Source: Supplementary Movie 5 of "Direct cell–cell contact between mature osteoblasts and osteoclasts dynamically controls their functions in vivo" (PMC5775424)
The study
The authors use intravital two-photon microscopy of skull bone in living, anaesthetised mice to film bone-forming mature osteoblasts and bone-resorbing mature osteoclasts together, and ask how they are arranged and interact, with or without intermittent parathyroid hormone (PTH).

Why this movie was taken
It is one of a set comparing untreated mice with mice given PTH for different times. This female Col2.3-ECFP/TRAP-tdTomato mouse received PTH (40 µg/kg/day, 5 days/week, under the skin) for 3 weeks. Cyan: mature osteoblasts (ECFP). Red: mature osteoclasts (tdTomato). Blue: bone (second harmonic signal). Yellow: places where software finds cyan and red overlapping in 3D. Single panel; the first frame shows blue and no yellow, the last yellow and no blue, so the same field is probably played twice, first as imaged, then as analysed. Frames are projections of image stacks, per the methods taken every 5 min; the clock runs from 0 to 8 h and may restart. Scale bar 100 µm.

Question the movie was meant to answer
After 3 weeks of PTH, how are the two cell types arranged, and where, how often and for how long do they touch, if at all?

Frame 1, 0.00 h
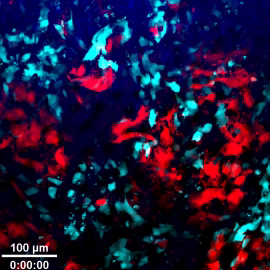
This is living skull bone, where osteoclasts dissolve matrix with acid and proteases and osteoblasts lay down new collagen that then mineralises. The two are coupled: in other work, osteoblast-lineage cells supply RANKL, which drives osteoclast formation, while signals from osteoclasts and resorbed matrix recruit or restrain osteoblasts. PTH acts directly on the osteoblast lineage; daily pulses favour formation but usually raise resorption too. The experiment asks whether, after three weeks of such pulses, the mature cells still keep to separate territories or mingle and touch.

At this moment both populations are abundant and interspersed. TRAP-tdTomato osteoclasts form large, irregular bodies and clusters, some elongated or curved, as expected of multinucleated cells spread on bone. Col2.3-ECFP osteoblasts lie between them singly or in small groups, though some patches remain mostly one type. Several pairs look closely apposed: osteoblasts border a curved osteoclast in the upper field, and others sit at the tip of a slender central osteoclast, where the two reporters coincide. Because this is a projection, such coincidence could be cells stacked at different depths, so contact is only a candidate. Collagen second harmonic signal is stronger toward the top and fades below, probably where marrow space lies in the imaged volume. One frame cannot show how long any contact lasts.

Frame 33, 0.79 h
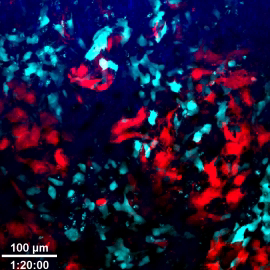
By the movie's clock, 80 minutes have passed, and the osteoclasts are remodelling their shape while the osteoblasts mostly hold position. On the right, a blocky osteoclast extends a thin process toward a neighbouring osteoclast within 10 minutes, keeps it for much of the interval, then shortens it as its body narrows. Just above, a ring-like osteoclast opens out and pushes a tip to the lower edge of an osteoblast. Such reshaping without net travel probably reflects actin turnover as cells probe or shift the area they cover; resorption itself is not visible.

Some contacts look just as changeable. Where an osteoblast borders the curved upper osteoclast, ECFP and tdTomato coincidence builds from about 25 minutes, peaks near one hour and persists, suggesting an osteoclast part has moved against, over or under it. At the slender central osteoclast, tdTomato brightens over the small patch of ECFP at its tip but fades slightly over the lower lobe of the adjoining osteoblast pair. By contrast, a small osteoblast stays against the edge of the blocky osteoclast even as that cell narrows. The mixed arrangement is therefore stable at the level of neighbourhoods, while some candidate contacts form and loosen over tens of minutes, largely through osteoclast movement.

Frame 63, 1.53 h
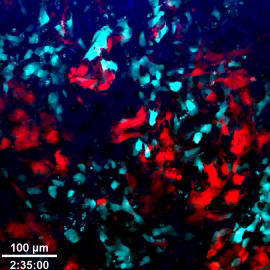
An osteoclast appears to be dividing its territory beside an osteoblast. In the ring-like osteoclast on the right, a cleft opens beside one arm from about 1:45 and deepens as the main body rounds into a compact block; the arm stays joined at its base until about 2:20 and stands apart by 2:35. Its tip stays at the osteoblast's lower edge, where the reporters coincide through 2:35, so this candidate contact persists through the reshaping. Osteoclast fission is known from other work (PMC7938889), but a thin bridge, or two cells that had been overlapping, could look the same. Below, two osteoclast bodies that were joined at the start have also drawn apart by about 2:15.

Elsewhere contact loosens: ECFP and tdTomato coincidence at the curved upper osteoclast weakens through this interval but stays above its starting level, so that overlap is reduced rather than lost. The slender central osteoclast also pulls back its lower tip.

Osteoblasts again largely stay put, although one draws a small lobe into a row of ECFP beads, probably a fragmenting process or shed vesicles.

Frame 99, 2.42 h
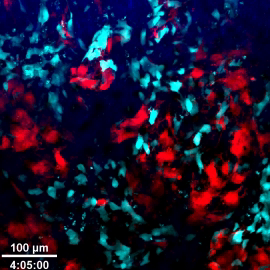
Contacts keep turning over, and different pairs turn over at different rates. The osteoclast fragment left at the lower edge of the right-hand osteoblast draws in its trailing arm and becomes compact, yet still coincides with ECFP at 4:05. That candidate contact has now lasted about two hours or more. At the central osteoblast pair, coincidence with tdTomato dwindles steadily to a faint trace by 4:05 although both osteoblasts remain. The osteoclast edge there may be thinning or withdrawing; a projection cannot show whether contact is actually lost.

Several osteoclasts are pulling in. The slender central cell shortens its lower limb, and in the upper right a long thin process gives way to rounded bodies. The curved upper osteoclast thins at its base, leaving its right arm nearly separate below the osteoblast.

Osteoblasts are also more plastic than the earlier notes implied: one bears short spikes near the central osteoclast, and the one abutting the formerly blocky osteoclast lengthens into a slender process. The ECFP beads thin out and largely disappear, consistent with shed material dispersing or being cleared, or with a process retracting.

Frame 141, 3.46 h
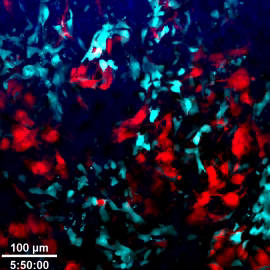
Osteoblasts now reshape candidate contacts as well as osteoclasts, so the earlier view that osteoclast movement largely drives them looks too narrow. On the right, the slender osteoblast that has abutted the same osteoclast since the start extends its lower process; from about 4:55 the process forks at the upper end of that osteoclast, which is now elongated, and stays beside it through 5:50. There is little reporter coincidence, so in projection this looks like edge-to-edge apposition, though depth is uncertain. In the upper field, tdTomato emerges within the large osteoblast group by about 5:30 and coincides strongly with ECFP, probably an osteoclast process pushing over, under or between those cells.

Osteoclasts also link with each other: below the elongated cell, the two bodies that were joined at the start but had come apart by about 2:15 are linked again by a thin strand from about 4:55 as the left one narrows. This could be a bridge preceding fusion, or simply overlapping processes. The compact fragment beside the right-hand osteoblast flattens but remains at its edge, while coincidence at the central osteoblast pair is nearly gone.

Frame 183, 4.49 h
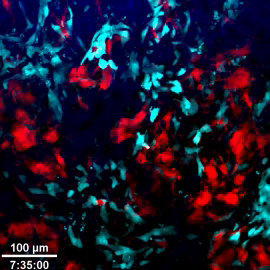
Osteoclasts are separating from one another while contacts with osteoblasts keep turning over. The strand joining the two osteoclast bodies on the right thins after 6:05 and has parted by about 7:00, and the elongated cell above also comes away from the left body. All three become more compact, so this link did not lead to fusion here. It was probably a retracting process, an overlap or a failed bridge.

The central osteoblast pair shows that projected coincidence can return to a site. From about 6:40, ECFP and tdTomato coincide strongly again at its lower lobe and still do at 7:35. In the large upper osteoblast group, coincidence fades by about 7:00, leaving a small tdTomato spot, consistent with a process withdrawing or changing depth. Other candidate contacts last longer: the forked osteoblast has stayed beside the elongated osteoclast since the start, more than seven hours. Neighbourhoods remain mixed throughout.

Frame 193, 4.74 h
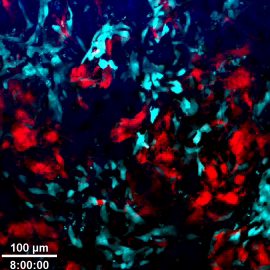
The neighbourhood is nearly static over these last 25 minutes, while small contact sites continue to fluctuate. On the right, the osteoclasts that parted earlier stay apart and compact, with no new bridge, so the separation was not a momentary gap. The forked osteoblast tip still lies beside the elongated osteoclast, extending that candidate contact to about eight hours.

At the central osteoblast pair, tdTomato coincidence at the lower lobe weakens, leaving a pale tip, whereas in the large upper osteoblast group ECFP and tdTomato coincide slightly more again where only a small tdTomato spot had remained. Thin osteoclast processes probably slide over or between the osteoblasts here, though small depth changes could look the same.

Across eight hours in this PTH-treated mouse, the mature cells therefore remain intermingled, with some pairings lasting the whole session and others brief or repeated. Which are direct contacts needs the 3D overlap analysis, and the movie does not show whether they carry signals.

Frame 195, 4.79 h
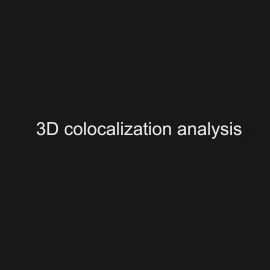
The cells show nothing new here: a title card replaces the tissue and announces the 3D colocalization analysis, so the missing signal is not a biological change.

The next section should test which candidate contacts are real. ECFP and tdTomato sit in different cells, so sharing the same small volume in depth means an osteoblast and an osteoclast are pressed together or interleaved, whereas cells merely stacked in the projection should drop out. The large upper osteoblast group and the central osteoblast pair, where coincidence came and went, are the sites to check. The forked osteoblast tip beside the elongated osteoclast may go unmarked even if the membranes touch, because edge-to-edge cells share little volume.

Overlap still has limits: light microscopy cannot resolve the narrow gap between two membranes, and osteoblast material taken up by an osteoclast could also score as overlap.

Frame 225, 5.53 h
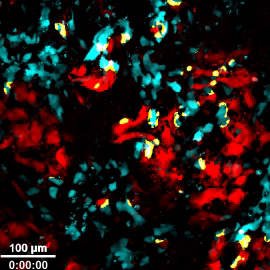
The clock is back at 0:00, so this is the starting tissue again, now with 3D overlap marked. Osteoblasts and osteoclasts already meet at about 40 small sites, typically some 50 µm² each, but most cells of either type carry no mark, notably in the osteoblast-rich and osteoclast-rich patches at left. Contact is therefore focal, mainly where the populations interleave.

Overlap follows the osteoblast's edge in several places: both flanks of the osteoblast beside the upper limb of the central osteoclast, and the right-hand osteoblast above the ring-like osteoclast. Osteoclasts probably press against or partly wrap these cells, though optical blur between neighbours, or edge-enhancing filtering before the overlap is computed, would also give rims. One lobe of the central pair is filled, suggesting stacking closer than depth resolution allows. Isolated round marks on osteoclast bodies may be small osteoblast processes or engulfed debris.

Edge-to-edge neighbours are marked as well: the small osteoblast abutting the blocky osteoclast on the right overlaps it along their shared edge, and the osteoblast bordering the curved upper osteoclast already has a partial overlap.

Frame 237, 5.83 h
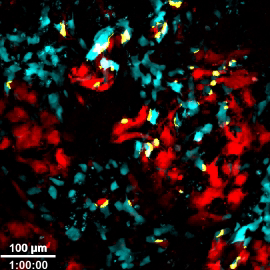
Over this first hour, contact areas shrink faster than the cells move, with total overlap down by about a third, which suggests that thin osteoclast edges pull back while both cell bodies stay. The osteoblast beside the central osteoclast's upper limb loses overlap on its far flank by 0:30 but keeps it on the flank facing the limb. The right-hand osteoblast loses most of its rim by 0:30, keeping small spots at its ends at 1:00. Partial wrapping that retracts would explain this, though faint rims could also drop below the detection threshold.

Osteoclast movement probably narrows another contact without ending it: the blocky osteoclast sends out a thin process, then narrows, and its overlap with the small abutting osteoblast shrinks to a compact spot. Nearby, a branched overlap on an osteoblast appears at 0:30 and is largely gone by 1:00. Round marks on the upper-right osteoclasts persist, so contact lifetimes vary.

At the curved upper osteoclast, 3D overlap falls while the projected signals still coincide, so the build-up seen there in projection was probably largely stacking in depth.

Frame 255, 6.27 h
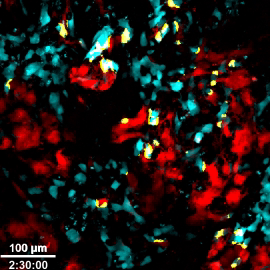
Contacts now re-form as well as retract, so partial wrapping looks dynamic and reversible. The osteoblast beside the central osteoclast's upper limb regains overlap on its far flank at 1:30, then shows it mainly there at 2:00, and by 2:30 on the facing flank and around its lower edge. Thin osteoclast processes probably slide around a nearly stationary osteoblast, though threshold flicker could shift faint rims.

Where the arm of the ring-like osteoclast is splitting away, overlap is absent from the osteoblast's lower end at 1:30 and 2:00, then appears at the arm's tip at 2:30. The arm can therefore make contact again even as it leaves its parent body, although the projected signals coincided all along. At the curved upper osteoclast, overlap instead grows by 2:30.

The osteoblast abutting the elongated osteoclast keeps overlap throughout, whereas a slender neighbour loses its contact by 2:00. A bright osteoblast gains a rim at 1:30 that has mostly gone by 2:00, and a mark on a lower osteoblast also vanishes by 2:00. Sampling every 30 minutes may miss brief breaks.

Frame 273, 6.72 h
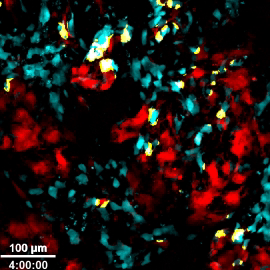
Several contacts now enlarge and consolidate rather than flicker, as osteoclast edges probably spread over or between osteoblasts that stay put. At the right-hand osteoblast, small separate overlaps, including the one at the osteoclast fragment's tip, become one patch by 3:00 that persists to 4:00, so this contact outlasts the split by nearly 1.5 hours. Overlap also spreads through the lower part of the large upper osteoblast group and fills most of the osteoblast bordering the curved osteoclast by 3:30. The bright osteoblast that had a brief rim at 1:30 regains overlap on one side from 3:00, and it widens by 4:00.

Others shrink: the round mark on the central osteoclast dwindles and is gone by 3:30, and the osteoblast beside the elongated osteoclast narrows its overlap, without losing it, as it thins into a process.

The lower lobe of the central pair keeps its overlap although the projected coincidence fades there, which fits an osteoclast edge that thins but stays in place. Large overlap patches could still partly reflect limited depth resolution or brighter reporter signal.

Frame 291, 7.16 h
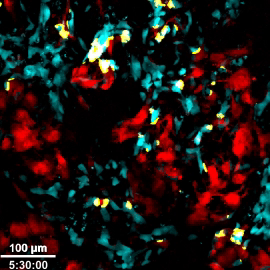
Contacts are being redistributed around the osteoblasts rather than simply gained or lost. At the central pair, overlap on the lower lobe shrinks to a dot by 5:00, while a small rim emerges at the top of its partner by 5:30. The osteoblast beside the upper limb keeps its flank contact through 5:00, then by 5:30 retains it only at its two ends. Nearby, an osteoclast draws out a hooked process by 5:00, so reshaping of thin processes probably drives these shifts.

New contacts also grow: overlap at the upper end of a curved osteoblast enlarges from a speck, and the site on a lower osteoblast that had been unmarked since 2:00 returns, larger, at 5:00 and persists. The right-hand osteoblast's contact shrinks unevenly to under half its 4:00 area, while the large upper group stays heavily overlapped.

The slender osteoblast beside the elongated osteoclast, marked in every sample since the start, lengthens its overlap by 5:30, as its process extends and forks along the osteoclast's edge.

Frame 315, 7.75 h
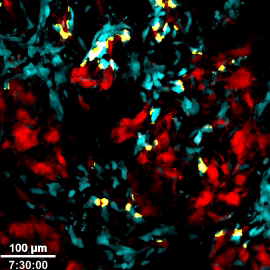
One osteoblast–osteoclast contact deepens while several others recede. Overlap on the slender osteoblast facing the elongated osteoclast broadens by 6:30, and by 7:30 it fills a widened lower process as the stalk above thins. This contact, present in every sample since the start, is therefore sustained and, after narrowing at mid-session, growing. The osteoclast edge probably spreads over the process, although the process could also be bunching up, or osteoclast material may lie above it within depth resolution.

By contrast, the osteoblast bordering the curved osteoclast loses about half of its overlap by 6:30 and most of it by 7:30 while both cells stay in place. The right-hand osteoblast's overlap dwindles to specks and is gone by 7:30, although the osteoclast fragment still lies at its lower end, so closeness in projection outlasts the marked contact. On the curved osteoblast, overlap first elongates, then breaks into specks.

The central pair's lower lobe regains overlap from 7:00, supporting repeated engagement, and a second contact appears at 6:30 on a lower osteoblast and persists. Contacts thus turn over individually within a stable, mixed neighbourhood.

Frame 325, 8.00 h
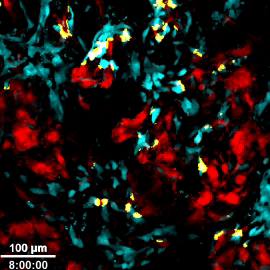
The osteoblasts and osteoclasts end the eight hours with most contacts holding while one is nearly lost over this last half hour. At the central pair, overlap that filled the lower lobe at 7:30 shrinks to specks along the lower edge by 8:00, while the neighbouring contact persists and a small one appears at the upper tip. The cell bodies barely move, so a thin osteoclast edge probably slipped off the lobe. Because this agrees with the weakening seen in projection, the lobe's contact is recurrent rather than permanent. The osteoblast beside the upper limb also loses most of its lower-end contact.

Overlap stays large on the slender osteoblast beside the elongated osteoclast, so this pair has been marked in every half-hourly sample for eight hours, and both lower osteoblast sites enlarge.

After three weeks of PTH, these cells are therefore intermingled with many focal contacts, lasting from under an hour to the whole session. Attributing this to PTH needs comparison with untreated mice, and what the contacts signal remains unseen.

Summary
Mature osteoclasts resorb bone and mature osteoblasts build it. Here both stay intermingled for eight hours after three weeks of PTH, although some patches remain mostly one type. Cell bodies largely hold position while their edges and processes reshape, probably through actin turnover. One ring-like osteoclast loses an arm, joined until about 2:20 and apart by 2:35. Two others, joined at the start, come apart by about 2:15, are linked again by a strand from about 4:55 and part by about 7:00.

Osteoblast–osteoclast overlap is focal. It persists in the large upper osteoblast group and redistributes around the osteoblast beside the central osteoclast. It fills most of the osteoblast bordering the curved osteoclast by 3:30, is about halved by 6:30 and mostly lost by 7:30. On the central pair's lower lobe it shrinks by 5:00, returns at 7:00 and falls to specks by 8:00. The right-hand osteoblast loses its overlap by 7:30. The slender osteoblast beside the elongated osteoclast is marked in every sample from 0:00 to 8:00: overlap narrows to 3:30, then grows until it fills the lower process by 7:30. Neither resorption, matrix formation nor signalling is visible.

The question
The movie largely answers this for one field. The cells are mixed, with single-type patches (0:00, 4:00 and 8:00). The analysed frames show 33–44 separate overlap sites at a time (mean about 38), typically some 50 µm², mostly along osteoblast edges where the populations interleave; many cells have none. Durations range from under an hour to the full eight hours, with about a dozen sites marked in every half-hourly sample. Half-hour sampling could miss brief breaks, and overlap does not prove membrane contact.

In the companion fields, counted the same way, the untreated mouse keeps its osteoblasts and osteoclasts in separate territories with about 12 sites, one week of PTH gives about 10, and six weeks about 27. These are single fields, but they fit other work in which the two cell types are segregated at rest and intermingle after three weeks of PTH (PMC8035405). In related imaging, osteoclasts touching osteoblasts did not resorb (PMC7604953), which this movie cannot report.

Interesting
Osteoclasts shed an arm (by 2:35) and join, part and rejoin. This could mean fission and abortive fusion, both known in RANKL-stimulated osteoclasts in living bone (PMC7938889 for fission and fusion), making osteoclast number fluid. I am moderately sure of the reshaping but unsure of membrane continuity. Mosaic membrane labels or photoconversion of one body would show whether cytoplasm is shared.

Overlap shifts between flanks of the nearly stationary osteoblast beside the central osteoclast (0:30–2:30), as if thin osteoclast processes slide around it. They could be sampling or restraining it. Confidence is moderate, because threshold flicker and the edge-enhancing filter behind the overlap could contribute. Faster, finer z-stacks with membrane reporters, then correlative electron microscopy, would test this.

Osteoblasts across the field become longer and less compact, with median aspect ratio rising from about 1.9 in the first hour to 2.1 in the last. The one- and six-week PTH fields show a similar rise, the untreated field almost none. They may be spreading or flattening as PTH levels change. Depth drift could mimic this, since second harmonic signal dims by about a third here, and each condition is one mouse, so confidence is low to moderate. Volumetric shape tracking with bone as a depth reference, in mice given PTH or vehicle at known times, would test it.

